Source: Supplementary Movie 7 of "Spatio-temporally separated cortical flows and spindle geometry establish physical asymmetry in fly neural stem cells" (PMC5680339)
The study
The authors film dividing neuroblasts, the neural stem cells of the Drosophila larval brain, which divide into two cells of different size. They examine how non-muscle Myosin II (Myosin) at the cell cortex is controlled during division, using live imaging, photoconversion, drugs, mutants and laser cutting.

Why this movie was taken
It is one of the cortical cutting experiments, done to examine cytoplasmic and cortical Myosin during division. A wild-type third-instar neuroblast in an intact brain lobe expresses Sqh::GFP, the tagged Myosin regulatory subunit (white; brighter means more Myosin). A pulsed UV laser was used to cut the cortex in anaphase. The yellow arrow marks the cutting site; a yellow box marks the lesion after the cut. Single panel, spinning disc confocal, one frame every 10 s. The printed clock runs from -100 s to 280 s; the matching figure counts seconds before and after the cut, so 0 s should be the cut. Scale bar 5 µm.

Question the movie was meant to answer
How is Myosin distributed in the cell before and after the cortex is cut in anaphase, and does that distribution change over time?

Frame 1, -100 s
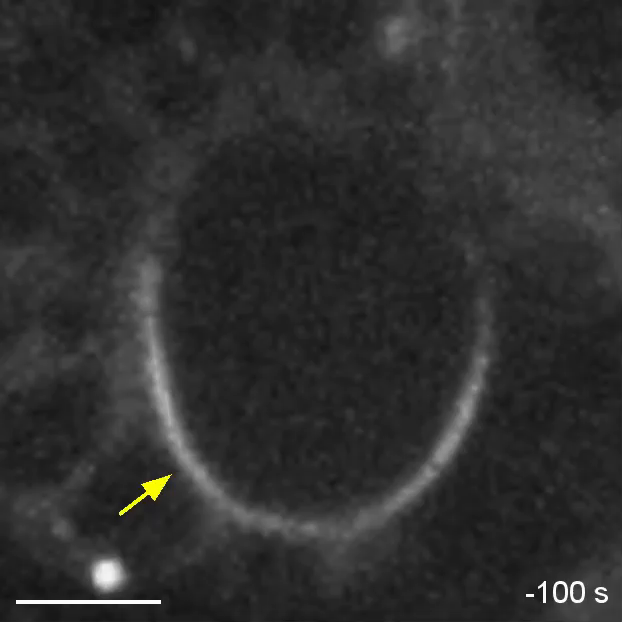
This larval neuroblast is dividing asymmetrically: it keeps a large apical self and buds off a small basal ganglion mother cell. Beneath its membrane lies an actin cortex on which Myosin II pulls, setting tension and stiffness, while a second pool of Myosin sits in the cytoplasm. In neuroblasts generally, Myosin is spread around the cortex in metaphase. It leaves the apical cortex at anaphase onset and the basal cortex about a minute later, and gathers at a basally shifted furrow. Apical cortex thus relaxes and expands first, helping to make the daughters unequal. Cutting the cortex will sever this contractile network locally and test how cortical and cytoplasmic Myosin respond.

The cell already appears to be in early anaphase, 100 s before the cut. Sqh::GFP forms a continuous band around one pole and up both flanks, but is almost absent from the opposite pole, which I take to be apical because it has lost Myosin first. The cell is slightly elongated, about 14 by 12 µm, with no furrow, so constriction has not begun. Its cytoplasm is uniformly dim, showing no local Myosin accumulation there. The planned cut site lies on the still Myosin-rich, probably basolateral, cortex, which is smooth and intact.

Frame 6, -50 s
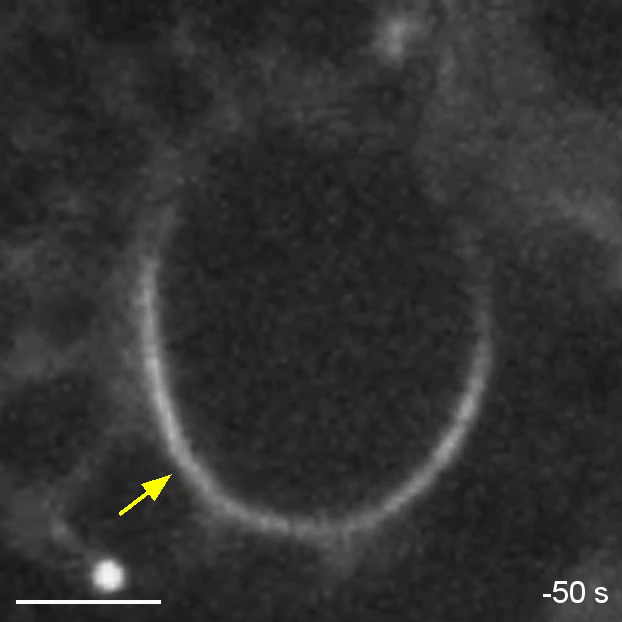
The neuroblast's Myosin pattern holds almost still over these 50 s. Sqh::GFP keeps the same continuous band around the Myosin-rich pole and flanks. The band's faint ends do not shift steadily in either direction, the cell neither lengthens nor pinches, and the cytoplasm stays uniformly dim. A steady band need not mean that individual Myosin molecules are fixed: they probably keep exchanging between cortex and cytoplasm, with binding and release in balance.

This stability makes my early-anaphase call less secure: anaphase cells usually elongate and redistribute Myosin within about a minute, and with no chromosome marker this cell could still be in late metaphase with uneven cortical Myosin, so the apical assignment is also provisional. The cortex at the planned cut site remains smooth and unbroken, which gives a stable baseline for judging later changes in both pools.

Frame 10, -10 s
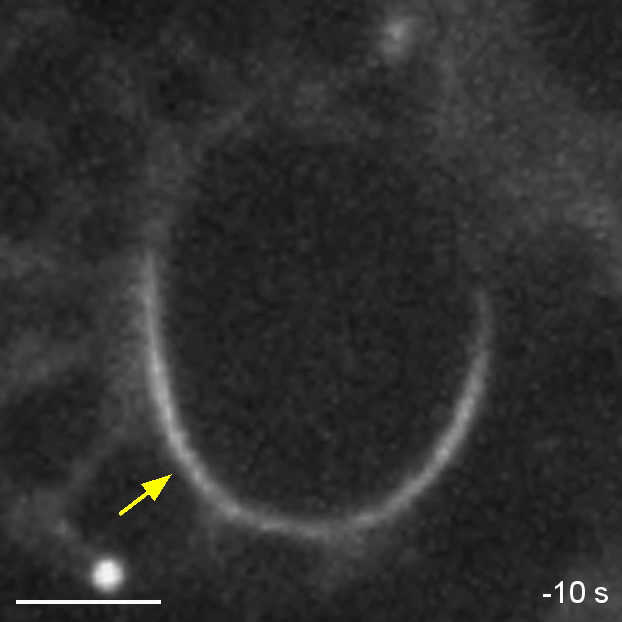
The neuroblast's contractile cortex stays at a standstill right up to the cut. The Sqh::GFP band, including its faint tails bordering the Myosin-poor pole, keeps its extent and relative brightness; the small fading since -50 s affects the whole field, so it is not Myosin leaving the cortex. The cytoplasm stays dim, the cell neither pinches nor bulges, and its cortex at the cut site is continuous 10 s before cutting.

The pattern itself favours early anaphase: in wild-type neuroblasts Myosin is uniform around the cortex at anaphase onset and then leaves the apical pole first (PMC10238489). Yet in control neuroblasts basal clearing starts only about 45 s after apical clearing (PMC10331462), so a half-cleared cortex should not rest for 90 s. The cell may be pausing, or these frames may have been taken closer together than the clock implies; late metaphase with uneven Myosin remains less likely. Either way, nothing before the cut foreshadows a loss of Myosin.

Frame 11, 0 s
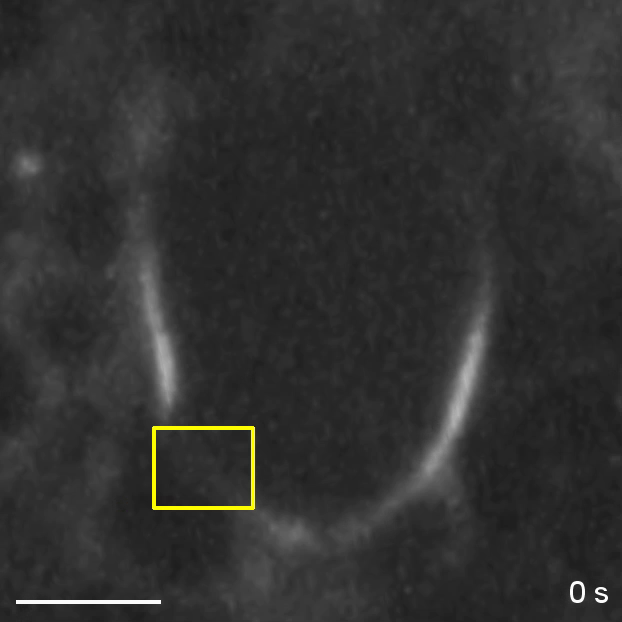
The laser has broken the neuroblast's contractile cortex: the Sqh::GFP band now stops on either side of the lesion, leaving a gap about 5 µm long where it was continuous in the previous frame. Destruction or bleaching at the cut, and recoil of severed actomyosin under tension, could both open such a gap. The flank-side stump is bright right up to its end, as recoil could produce, but one frame cannot separate these causes. No bulge of cytoplasm is visible through the breach yet.

Away from the cut, Myosin remains strong on both flanks but is dimmer across the pole between them. This could be the start of basal clearing and equatorial enrichment, which would support anaphase, or damage spreading from the cut. Surrounding tissue has also changed abruptly, so the imaged plane has shifted and more than 10 s may have passed. For the same reason the slightly brighter cytoplasm cannot yet be read as Myosin release, and the blurred signal beyond the band's apical end on the cut side may belong to neighbouring tissue.

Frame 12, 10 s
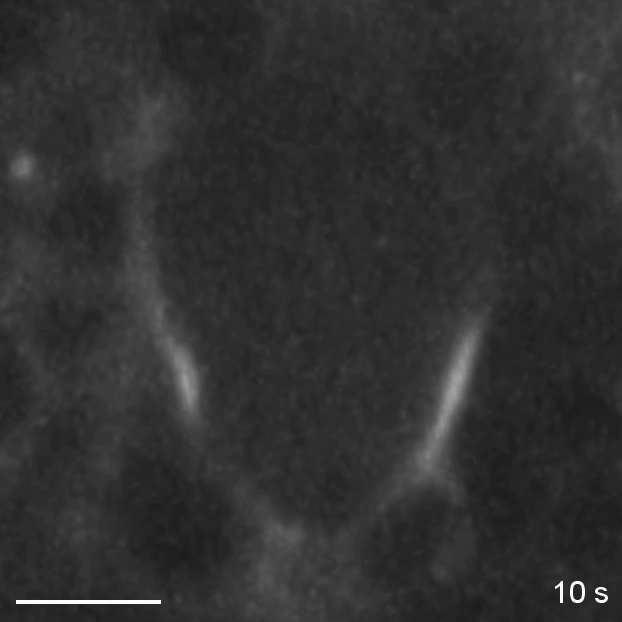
The neuroblast begins losing cortical Myosin on both flanks, not only beside the cut, while its cytoplasm gains some. The two Sqh::GFP bands shorten, mainly from their apical ends, and dim; together they lose over a third of their signal in 10 s, and the basal line fades too. The cytoplasm brightens diffusely by about a tenth while neighbouring tissue does not, so a general brightness change is unlikely: Myosin is probably detaching into the cytoplasm. Basal clearing at anaphase may contribute to the basal fading.

What remains still pulls, or the cell has lost some volume: it narrows by about 1 µm at this level, the cut-side flank bends inward and the uncut flank tilts in. This could be an early furrow or a brief wound contraction, and leaked cytoplasm or a focus shift could contribute.

The cut-side stump moves inward rather than back from the lesion, so there is no sign of continuing recoil, though a faster one could have finished before the 0 s frame. A faint line now crosses much of the gap, possibly early cortical repair, or a neighbour's cortex.

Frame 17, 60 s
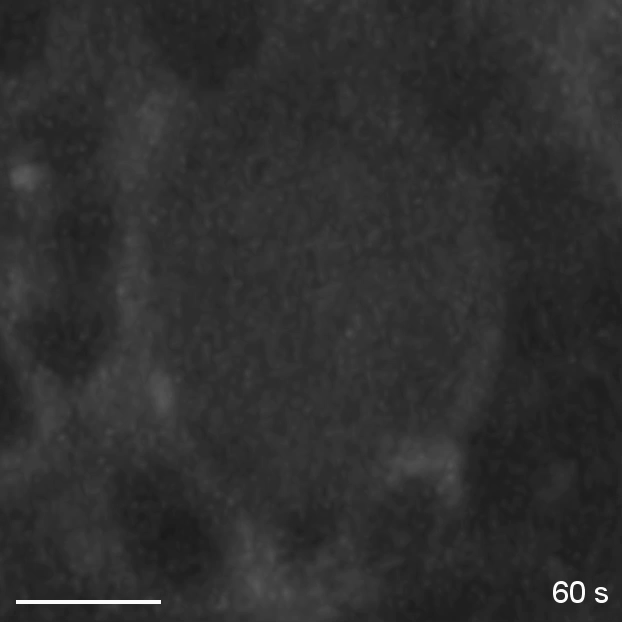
The neuroblast loses almost all the Myosin from its flanks, apparently by releasing it into the cytoplasm. The two Sqh::GFP patches have lost about nine-tenths of their signal by 20 s and are nearly gone by 30 s. Over the same frames the cytoplasm brightens throughout, ending nearly a third above its level in the cut frame, while neighbouring tissue keeps its signal. Bleaching or a general brightness change cannot explain opposite changes in the two pools, although a focus change could exaggerate the loss. The glow left at the uncut basal corner outlines a neighbouring cell.

The cortex relaxes after its Myosin has gone: from 20 s the flanks reverse their inward bend and move apart by nearly 2 µm at the former patches, and the uncut side bows outward. The earlier inward bend was therefore an abortive furrow or a brief wound contraction. Loss far from the lesion points to a cell-wide response, perhaps calcium entry or disrupted Rho signalling disassembling actomyosin, though neither is visible. In wounded Drosophila embryos Myosin instead gathers around the wound, whereas wounded mammalian cells in culture can depolymerise actin (PMC6223217). Dying or leaking remains possible, but the cytoplasm has not emptied. No ring has re-formed by 60 s.

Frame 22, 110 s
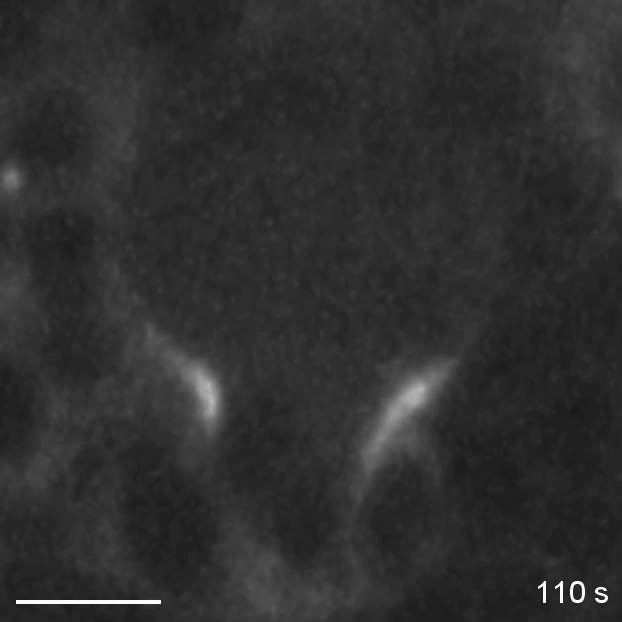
The neuroblast reloads Myosin onto its equatorial cortex and begins cytokinesis in earnest, so the collapse was reversible. Sqh::GFP reappears on both flanks by 70 s, brightens and condenses, sooner and more compactly on the cut side, while the faint basal line beside that patch fades. By 110 s the flanks hold more than half the signal they had in the cut frame. The cytoplasm dims in step, losing about half of what it had gained since the cut, so the released pool has probably been recruited back, although flow along the cortex may also help concentrate it. Refocusing could explain part of the sudden return, but not the continued concentration and pinching.

The patches, presumably two cross-sections of a re-formed ring, approach steadily from about 10 to 7 µm apart by 110 s. One flank apical to the furrow bulges outward, as expected if Myosin-poor cortex yields to the pressure. Renewed Rho activation probably brought Myosin back. The spindle may confine it rather than permit its return: in a companion cut of a neuroblast whose spindle had been removed with colcemid, Myosin also returned, but spread broadly along the flanks and basal pole. My concern at 60 s that the cell might be dying now looks unlikely.

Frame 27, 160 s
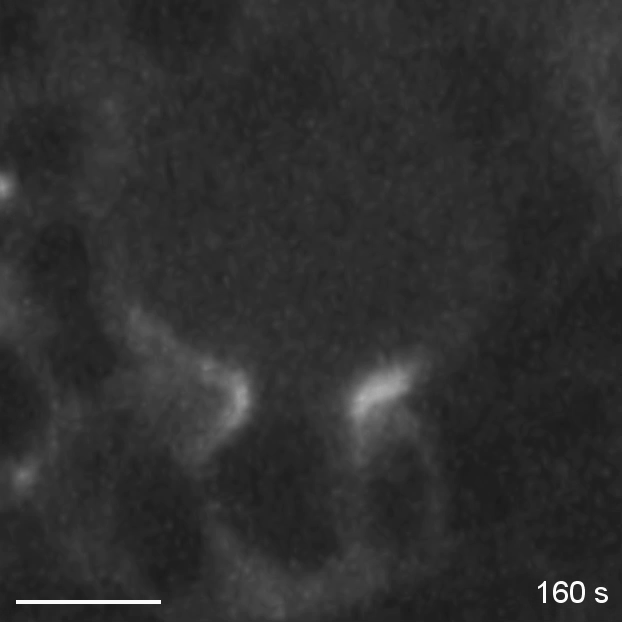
The neuroblast keeps constricting at a basally shifted furrow, so the Myosin it reloaded after the collapse is forming a working ring. The two Sqh::GFP patches draw in by similar amounts at a fairly steady pace, from about 7 to 5 µm between their brightest parts, and leave an opening of roughly 3.5 µm. One patch shortens from nearly 5 to about 3 µm and loses its basal tail, while the other bends into a sharp inward wedge. Myosin is probably compacting as actin filaments slide and the ring disassembles in step with closure, with some local detachment.

Beyond the furrow, a small basal bud rounds up, about 5 µm wide against roughly 13 µm for the apical side, the size difference expected of a future ganglion mother cell. Myosin stays sparse around both poles, so force is focused at the equator. Cytoplasmic Myosin remains diffuse and changes little, giving no sign of a second release. The cytoplasms are still connected in this plane.

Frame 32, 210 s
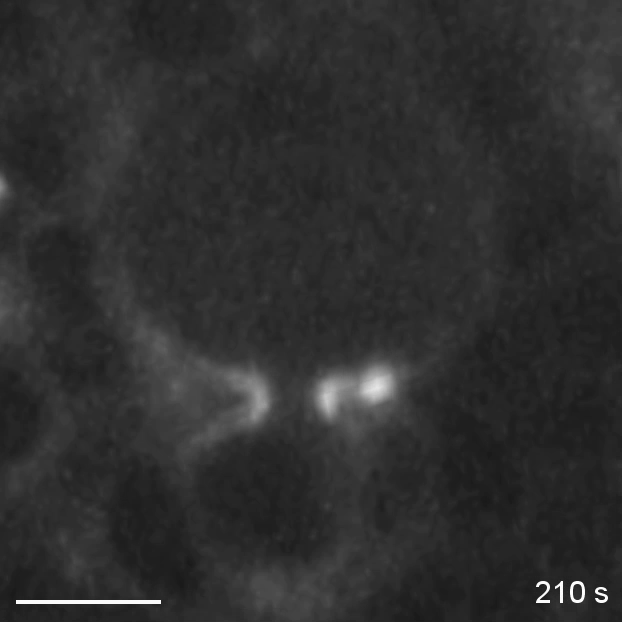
The neuroblast closes its furrow towards a narrow bridge, and the reloaded Myosin ring keeps working without another collapse. The opening shrinks steadily from about 3.5 to 1.6 µm, but ingression becomes lopsided: the flank with the compact patch advances roughly twice as far as the wedge-shaped one. Unequal Myosin loading, or neighbours resisting on one side, could explain this.

The compact patch also resolves into two Sqh::GFP foci about 1.7 µm apart. One advances with the furrow tip while a brighter one stays near its original place, so my reading of that patch as one ring section was too simple. The outer focus may be Myosin left behind on the furrow wall as the ring moves inward, or a membrane fold or adjoining cortex.

Cytoplasmic Myosin stays low and diffuse on the apical side, so most visible enrichment remains at the furrow. The large apical and small basal sides are now well rounded, but their cytoplasms still appear connected.

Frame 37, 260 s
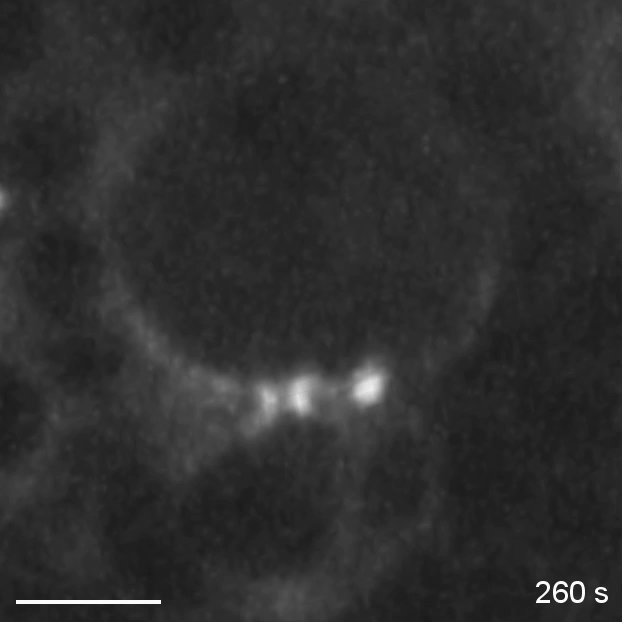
The neuroblast draws its Myosin ring almost shut, leaving only a narrow bridge between the future neuroblast and ganglion mother cell. The two inner Sqh::GFP foci move from about 2.3 to 1.1 µm apart, leaving an opening of roughly 0.5 µm, near the resolution limit. Closure is slower than in the previous interval, perhaps because the ring is compressing the bundled spindle midzone. Ingression stays lopsided: one focus advances about 0.9 µm, while the wedge-shaped side, the flank that was cut, moves only about 0.3 µm and compacts into a short focus.

The outer bright focus falls further behind, from about 1.8 to 2.4 µm from the inner one, joined by a faint line. It is therefore not part of the closing rim, which fits Myosin left on the furrow wall, though a neighbour's cortex remains possible.

Faint Myosin spreads along the large daughter's flank, rising gradually rather than in one step, so a sudden focus shift is unlikely. This probably is the normal efflux: in uncut neuroblasts a pool of Myosin flows from the closing ring over both daughters' cortices, peaking at about 80% ingression (PMC10238489). The cytoplasm stays dim and diffuse. Abscission cannot be judged without a membrane marker.

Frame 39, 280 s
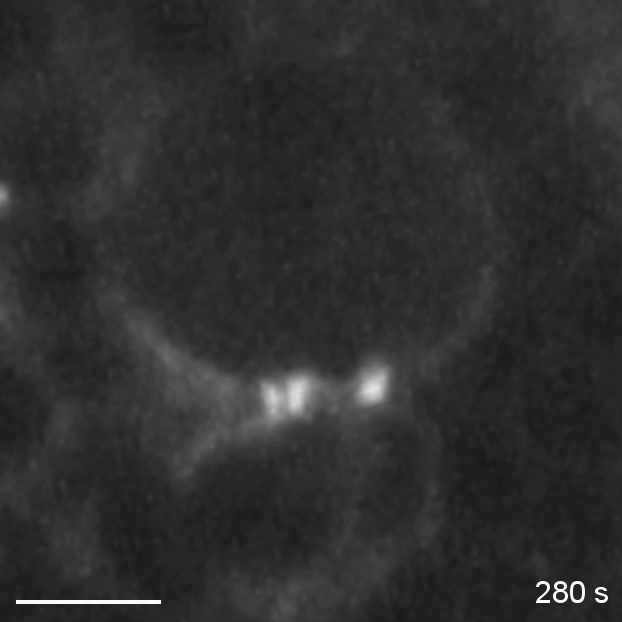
The neuroblast has all but finished constricting. Its two inner Sqh::GFP foci close only from about 1.1 to 0.8 µm apart, all by 270 s, after which the gap merely flickers at the resolution limit. The ring has probably run up against the compacted spindle midzone and is maturing into a stable bridge, although slow closure could continue unresolved. The outer focus stays bright and about 2.6 µm away, so it still looks separate from the ring.

The large daughter's flank line brightens slightly further, and lines run from the wedge-shaped furrow side along the facing flanks of both daughters, as continued efflux would produce, though neighbouring cells contribute on that side. The cytoplasm of both stays dim and diffuse.

Overall, the cut was followed by nearly complete loss of cortical Myosin with a clear, diffuse cytoplasmic rise, then recruitment to a basally shifted furrow as the cytoplasm dimmed again. That sequence fits exchange between the two pools, but without tracked molecules it cannot establish the route.

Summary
A dividing neuroblast balances two Myosin pools: cortical Myosin pulls on actin and sets tension, while cytoplasmic Myosin can exchange with it. From -100 to -10 s this cell kept an unchanging Sqh::GFP band around its probable basal pole and flanks, with little Myosin at the opposite, presumably apical, pole and a dim cytoplasm. At 0 s the cut opened a gap about 5 µm long. By 10 s both flanks were already losing Myosin; by 20 s about nine-tenths was gone and by 30 s nearly all, while the cytoplasm rose nearly a third above its level in the cut frame. The flanks then moved apart, as expected of a relaxing cortex. From 70 s Myosin returned to the equator as the cytoplasm dimmed, and formed a basally shifted ring. This narrowed to an opening of about 1.6 µm at 210 s and nearly closed by 270–280 s, separating a large apical from a small basal side. Abscission was not visible.

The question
The distribution clearly changes over time: a polarised cortical band (-100 to -10 s), an interrupted band (0 s), almost no cortical Myosin with a brighter, diffuse cytoplasm (30–60 s), equatorial patches (70–110 s) and a closing ring (160–280 s), with faint flank signal late, probably the normal efflux from the ring (PMC10238489). The opposite changes in the two pools, while neighbouring tissue stayed steady, suggest that Myosin detached into the cytoplasm and was later recruited back. Companion movies support a response to cutting: an uncut neuroblast kept its equatorial Myosin throughout furrowing, whereas a cut, colcemid-treated rod mutant neuroblast also lost cortical Myosin within about 40 s, its cytoplasm brightened, and an adjacent uncut neuroblast largely kept its cortical Myosin. Limits remain: the imaged plane shifted at the cut, so levels before and after it are not strictly comparable. The standstill before the cut is longer than expected in anaphase. Without tracked molecules the route is inferred.

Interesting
First, the neuroblast lost Myosin far from the lesion, then began rebuilding a working ring within about a minute. A cell-wide wound signal, such as calcium, may transiently override Rho activation. I am confident of the loss, but unsure of its cause. Calcium and Rho sensors, z-stacks, and mock cuts beside the cell would test this.

Second, the division stayed unequal despite the collapse, so the cue placing the furrow probably outlasts cortical Myosin. Neuroblasts use both a polarity and a spindle pathway to place the furrow (PMC4544045). Without a spindle, Myosin in the companion cut returned broadly over the flanks and basal pole, so the spindle probably confines it. Imaging spindle and polarity markers during the collapse, and cutting polarity mutants, would separate the two.

Third, the ring closed lopsidedly and one bright Myosin focus stayed behind. The flank that lagged is the cut one, and late in closure it held less Myosin, so incomplete repair could slow it; a neighbour's resistance could too. The stranded focus could be Myosin on the furrow wall or a neighbour's cortex. I am confident that it separates, but not of its identity. A membrane marker, 3D imaging, neuroblast-only Sqh::GFP and cuts on either flank would distinguish these.

